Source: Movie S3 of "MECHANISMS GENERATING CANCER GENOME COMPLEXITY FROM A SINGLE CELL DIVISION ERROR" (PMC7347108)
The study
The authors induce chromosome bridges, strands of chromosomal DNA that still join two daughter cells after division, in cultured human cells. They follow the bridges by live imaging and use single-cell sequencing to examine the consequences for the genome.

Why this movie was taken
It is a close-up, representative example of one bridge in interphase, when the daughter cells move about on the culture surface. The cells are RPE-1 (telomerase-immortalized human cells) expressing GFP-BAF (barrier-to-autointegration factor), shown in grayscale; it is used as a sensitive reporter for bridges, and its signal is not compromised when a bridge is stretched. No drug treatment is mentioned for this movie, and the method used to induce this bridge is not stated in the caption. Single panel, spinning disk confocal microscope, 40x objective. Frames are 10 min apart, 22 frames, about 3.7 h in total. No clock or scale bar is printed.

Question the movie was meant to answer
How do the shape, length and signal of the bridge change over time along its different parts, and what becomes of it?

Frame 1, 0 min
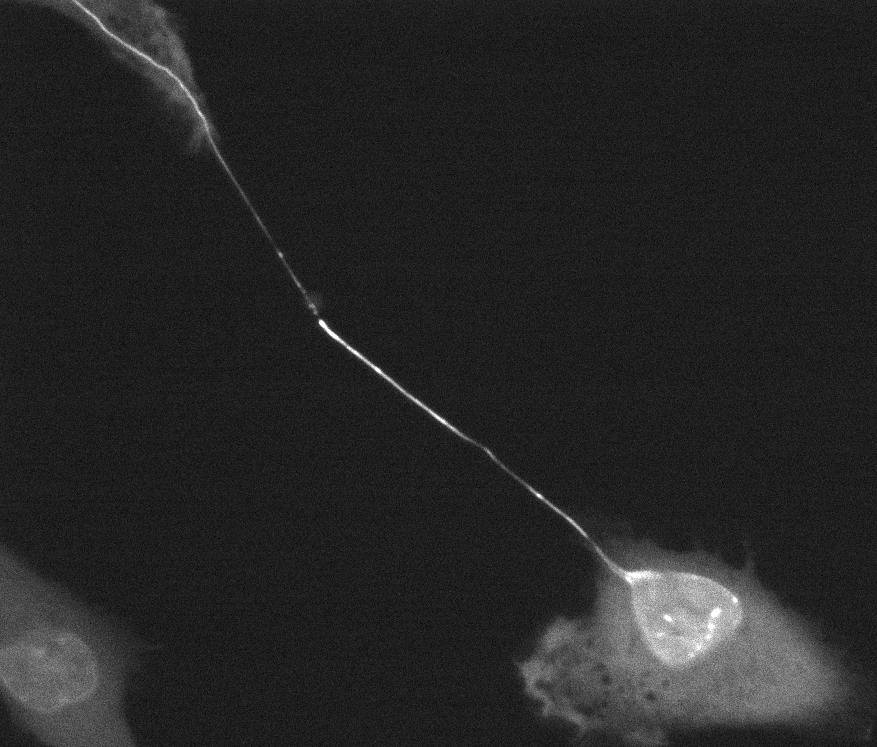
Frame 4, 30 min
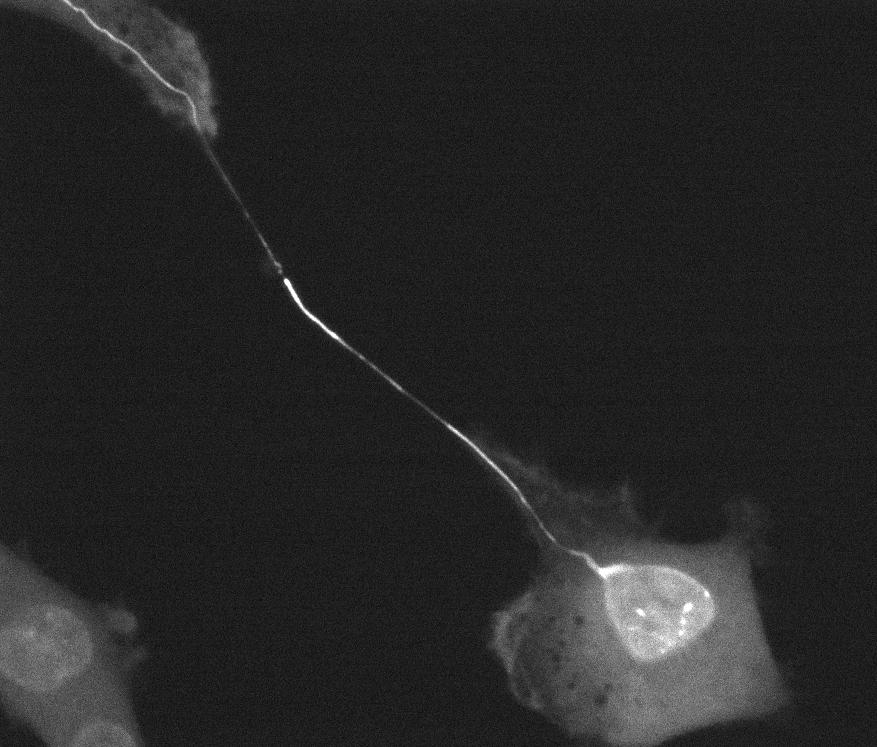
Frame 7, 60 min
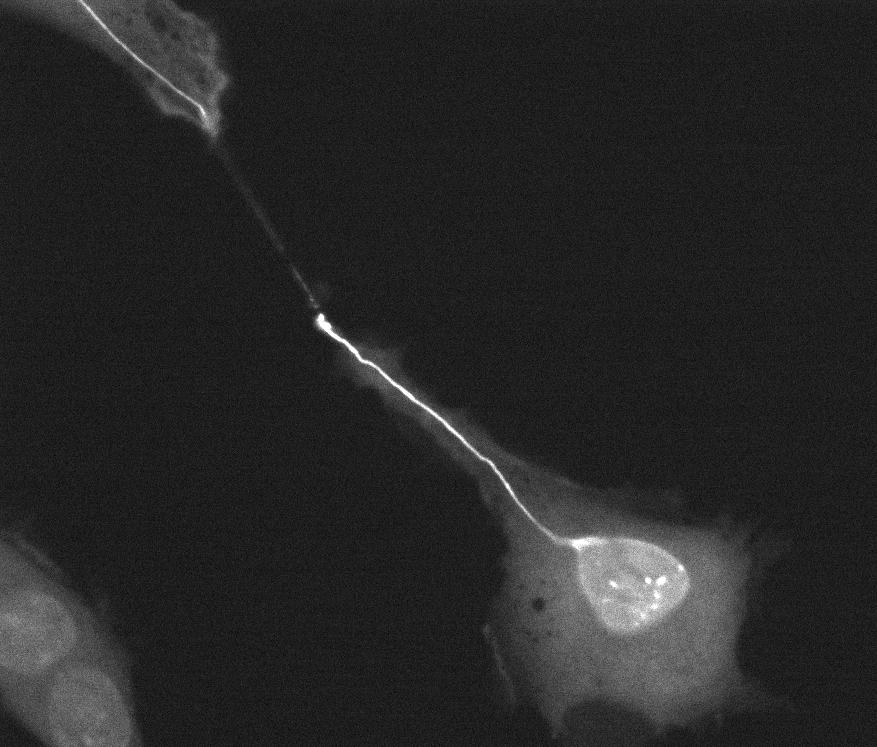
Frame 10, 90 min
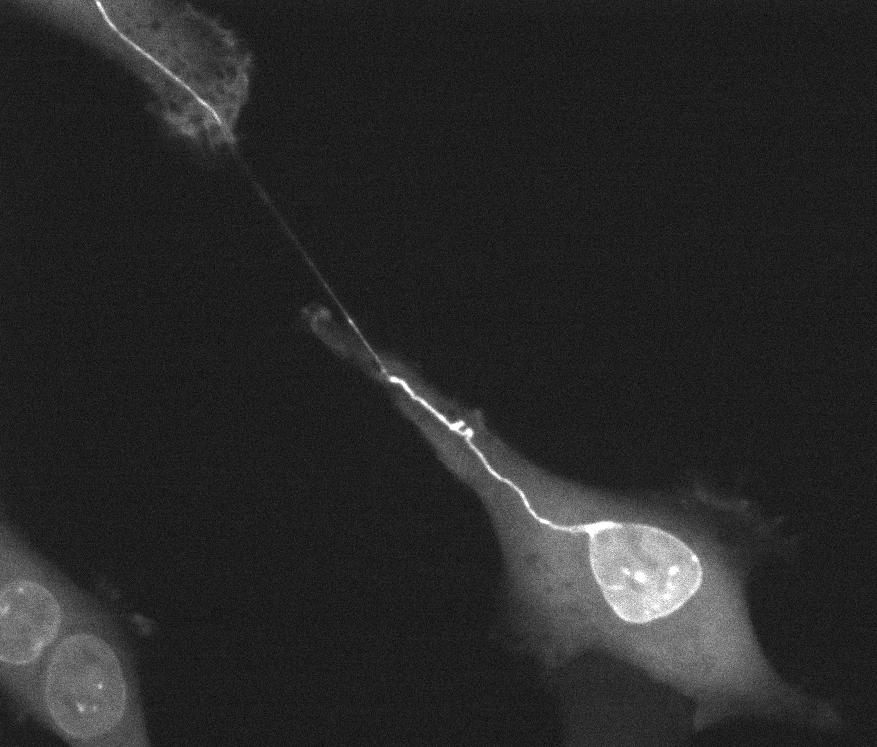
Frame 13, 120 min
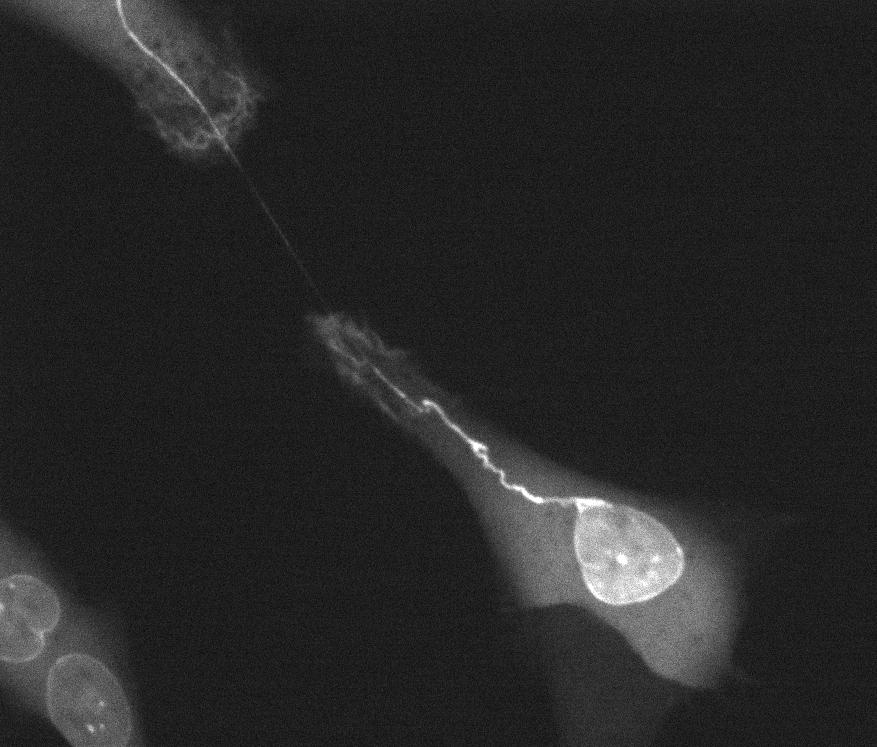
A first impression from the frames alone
A sharp dense-to-thin boundary persists on one continuous strand while it moves both ways. The BAF-rich and faint stretches meet at an abrupt edge at 0 min. The edge slides toward the far daughter until 50 min, then retreats, and stays recognisable until about 150 min. A strand under equal tension would be expected to stretch more gradually. A midbody remnant, a grip that isolates tension, or a difference in envelope coverage could each make the edge. A more speculative option is that bridge chromatin has compact and extended states that coexist under load, as when nucleosomes are lost. If the edge moves relative to the chromatin, material is converting between states. If it moves with the chromatin, it is a fixed structure such as a midbody.

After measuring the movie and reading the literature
Bridge's bright-to-faint edge keeps its neighbouring dots
On the one DNA bridge filmed here, the abrupt border between bright and faint parts, already marked in the paper, slid out and back while a row of small dots on its faint side stayed at nearly the same distances in all 9 frames from 0 to 80 minutes, so it looks like a lasting mark on the faint strand; what that mark is was not tested.

A chromosome bridge joins two RPE-1 daughters, bright with GFP-BAF on one part and faint on another. The first reader asked whether the abrupt border is a fixed structure or a front where chromatin changes state. Two limits come first: this is one bridge, and no marker for a midbody, envelope or histone was imaged.

The border is real. In 7 of 7 frames to 60 min it rises over 3-6 pixels, though bright pixels are partly clipped. It travels about 72 pixels toward the far cell by 50 min, then springs back about 67 pixels in one frame. Close up, it is a narrow BAF-poor gap, then a string of beads beside a faint swelling.

The beads bear on the question. Five lie about 8, 16, 31, 42 and 76 pixels from the edge in 9 of 9 frames to 80 min, the third and fourth drifting by the end. Frame-to-frame correlation of that stretch is 0.93 falling to 0.77 by 70 min, then collapses. A front converting dense to faint strand should add or remove material there, and none is visible.

Some measurements go against a simple fixed mark. Correlation to the first frame clears its null only in f2-f5. Chance agreement of bead spacing was not tested. The dense side does not keep its pattern: correlations fall to 0.44-0.59, and its bright patch shifts from the edge to about 77 pixels away. So fixity is shown for the faint side only. A line fit holds the bend near one place in 5 of 5 frames from 10 to 50 min while bend-to-edge length grows from 16 to 71 pixels; a curvature method had it wandering. That the bridge slides past a snag is therefore inference. After about 90 min the test fails: cytoplasm surrounds the edge, and by 120-140 min the dense tip is a hook.

What the mark is remains untested: a midbody remnant, a lasting break in BAF coverage, or a fold of strands.

The border itself is in the paper. Fig. 1D marks it on this bridge as taut/slack; the text reports breakage in the taut part in 23 of 25 cases; Fig. S5 shows adhesions at a bend and myosin at a transition, favouring local force. This bridge parts in its faint stretch by 180 min. Movie S1, 1 of 5 opened, has a similar lasting edge, but cannot resolve a gap.

What is new is small: constant spacing to faint-side beads, in one bridge. Staining a midbody protein at such a border would test the cause.

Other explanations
(a) Compact/extended chromatin converting at the edge: against, 0-80 min bead distances stay nearly constant. For: the dense-side pattern does shift, and the thin side fades (median 162 in f1 to 92-105 in f6-f8). Not testable after about 90 min. About 0.12 for 0-80 min. (b) A grip isolating tension: a grip fixed to the substrate at the edge is against the data, since the edge leaves the bend by 71 px; a grip at the bend, or by the near cell after 60 min, is plausible, and the paper's myosin at a taut/slack transition (Fig. S5C) favours local force. 0.4 as a contributor. (c) Lasting break in BAF or envelope coverage without a midbody: fits the spacing equally well, 0.35 as identity. (d) Overlapping strands, differing strand number or a folded loop: the hook at 120-140 min suits it, 0.2 as identity. (e) Focus or display artefact: the method took seven planes at 1 um (whether this movie is a projection is not stated) and the edge moves with the object; clipping sharpens it somewhat. 0.03.

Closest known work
Nearest: PMC7347108 (source, opened): the same boundary, marked and called taut/slack. Left as new: in this one bridge the edge keeps its distance to faint-side beads for 0-80 min, with a BAF-poor gap. PMC10131833 (opened, passages): ANKLE1 in the midbody bulge, PRC1/CEP55/PLK1 as bands flanking the dark zone, chromatin bridges processed there; differs, no BAF edge followed in passages read. PMC4855533 (opened, passages): midbody layout and LAP2b-marked bridges kept intact by the abscission checkpoint; differs, cytokinesis and no taut/slack edge. PMC13258145 (opened, passages): BAF recruited to and stabilising stretched bridges; differs, no edge dynamics in passages read. PMC12528419 and PMC12940321 (abstracts only): tension and actin at bridge bases. The nucleosome-loss paper the source cites was not opened.

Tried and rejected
Curvature-based bend detection disagreed with the two-line fit; the latter matches the visible bend in a check, but the choice was made after seeing both. Integrated BAF of the taut segment not used: the far margin moves and cytoplasm overlaps. S1 kymograph cannot resolve a gap. Correlation to f1 fails from f6 on; the claim rests on bead positions and adjacent-frame correlations, neither with a null. Dense-side correlation did not support fixity there. Edge tracking after f12 is unreliable because of the hook.

